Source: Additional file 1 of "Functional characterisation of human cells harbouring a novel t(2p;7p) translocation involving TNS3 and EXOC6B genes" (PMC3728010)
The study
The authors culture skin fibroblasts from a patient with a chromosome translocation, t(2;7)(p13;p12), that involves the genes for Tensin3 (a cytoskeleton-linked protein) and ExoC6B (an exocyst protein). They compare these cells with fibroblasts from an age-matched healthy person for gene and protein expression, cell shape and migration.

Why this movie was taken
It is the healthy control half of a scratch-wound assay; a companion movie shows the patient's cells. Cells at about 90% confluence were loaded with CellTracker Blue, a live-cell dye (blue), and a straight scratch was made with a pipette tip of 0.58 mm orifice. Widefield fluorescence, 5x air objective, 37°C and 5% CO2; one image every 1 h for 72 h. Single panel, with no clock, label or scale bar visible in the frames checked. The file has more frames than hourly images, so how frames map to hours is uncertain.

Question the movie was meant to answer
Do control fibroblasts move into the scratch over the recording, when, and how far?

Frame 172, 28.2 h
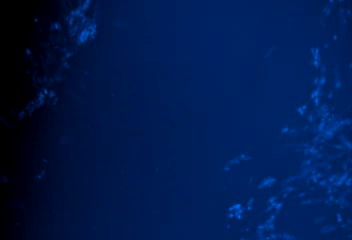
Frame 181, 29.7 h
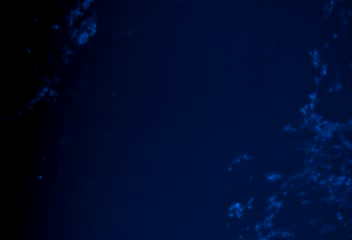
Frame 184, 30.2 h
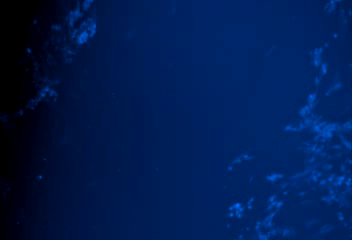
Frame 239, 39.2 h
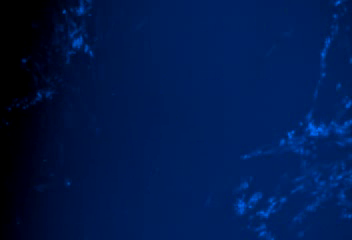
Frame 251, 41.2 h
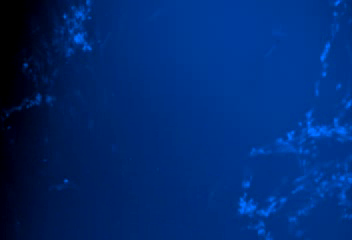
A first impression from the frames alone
Label brightness and behaviour separate: faint spindles cross the wound while bright cells bead up and clump. Seen: from about 20 h, faint elongated cells emerge past the bright left margin, reach mid-gap by 33-34 h and approach the lower right cluster by about 61 h. The bright cells stay as compact clusters near their starting margins. Equally bright fields at 12-15 h lack the faint cells, so rising background alone does not reveal them. Known: division dilutes CellTracker dyes, and spread cells look dimmer than rounded ones in widefield. Inference: the effective migrants may be dye-poor, divided or well-spread cells coming from behind the original edge, while heavily loaded cells are impaired. If so, tracking the bright margin, the obvious readout here, would measure the wrong cells and could bias the comparison with the patient's cells.

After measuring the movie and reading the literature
Faint cells enter the wound; bright cells clump
In one recording of a scratch made in healthy skin cells, most strongly glowing cells bead up and clump near the wound edges while dim, slender cells move into the gap; the authors' own wound outline already lies ahead of the bright clumps, and why the bright cells clump was not tested.

The claim's weak points come first. Nothing in these files tests cell death, dye load, division or lineage, so cause is untested. There is one control field. Bright objects are not fixed: 16 of 63 tracked at 40-70 h moved inward by more than 5 pixels. Early faint movement is sparsely sampled (8 tracks at 20-40 h, 1 inward).

What is seen is still a real difference in behaviour. The bright margin cells start as spindles and their label beads within hours (median aspect 2.10 to 1.54 by 8 h, though 1.66 at 12 h). They gather into clusters, and the outer bright edges do not advance. Faint spindles appear beyond the left margin from about 20-23 h and later also ahead of the right. At 40-70 h, 12 of 31 faint tracks moved inward by more than 5 pixels and 1 of 31 outward, with a median speed of 2.21 pixels/h against 0.74 for bright objects. Only a few leaders are near mid-gap at 33-34 h; the left front is at 172-185 of 352 pixels by 59-62 h.

Rising background does not explain it. At similar background, contrast ahead of the margin rises from about 0.016 to 0.058 while mid-gap is unchanged, and pasted faint cells were recovered in 329 of 383 early trials.

The patient movie, probably from the same run (background r=0.96), shows spindles closing the gap as they dim, with a minority of bright bodies left behind. In a matched box, control and patient gap cells have similar contrast at 56-62 h, but the control's are dimmer at 40-47 h. Ordinary label loss is therefore sufficient late on; a dye-poor subset is not excluded earlier. My preferred account, at about 50%, is injured bright cells plus surviving cells with faded label. Rounding and detachment after CellTracker Green is documented in mesenchymal stem cells (PMC6593614); this is a precedent, not a test of CellTracker Blue.

The reader's methodological warning fails for the published example: Figure 4A outlines a front well ahead of the bright clusters on both sides. The text read does not discuss the clumps. A narrower possibility remains, that clumping delayed the control's start (18 h against 12 h), but one field per genotype and unknown display scaling leave it at 18%.

Verdict: partly confirmed observation, partly supported interpretation, and a new case of a known kind: a caution about labelled scratch assays rather than new biology.

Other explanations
1. Faint cells are a dye-poor or divided subset from behind the edge, as the first reader proposed (about 20%). For: dimmer than patient gap cells at 40-47 h; appear beyond the margin. Against: similar contrast at 56-62 h; no divisions or origins can be scored.
2. Bright cells are alive, rounded or piled up, and look bright because they are thick (about 22%). For: 16 of 63 bright tracks move inward; widefield brightness rises with thickness. Against: early beading and falling number.
3. Faint cells present all along and only revealed by rising background (under 5%). Against: matched frames and 329 of 383 spike-in recoveries. Cells thinner than the test signal remain possible.
4. Compression or display artefact (under 3%). Against: persistent moving spindles, 12 of 31 inward against 1 of 31 outward, and the authors outline this front too.

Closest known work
PMC6593614 (opened): CellTracker Green CMFDA lowers viability and metabolism of human mesenchymal stem cells; some lose spindle shape, shrink, round and detach; signal falls 69% by day 7. Same: dye family, rounding and label loss. Differs: dye, cell type, no wound, no bright-against-faint motion in one culture.
PMC3728010 (opened): the source; Figure 4A outlines the front without comment.
PMC3167843 (not opened, abstract only): separates free space from cell damage in an epithelial wound assay.
PMC11468280 (not opened, abstract only): re-examines toxicity and phototoxicity of a blue nuclear dye in live imaging.
Left as new: only the description, in one control field, of this split in a CellTracker Blue fibroblast scratch. Eight searches showed no such report, in titles and openings only.

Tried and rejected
Rising background as sole cause: rejected. Earlier claim that control and patient gap cells match in brightness at all hours: narrowed after the matched-box test, which shows the control dimmer at 40-47 h. Low-background counts (f97, 111, 151, 162) and patient frames before about 12 h: unusable because of clipping and compression. The static streak as positive control: unsuitable, its contrast falls from about 0.2 to 0.03, so spike-ins were used. Bright-to-faint lineage by zoom: not resolvable. First run of the matched-box and tracking script gave no output; rerun as a check. Pixel matching of Figure 4A to frames: figure not available to the script, so by eye only.

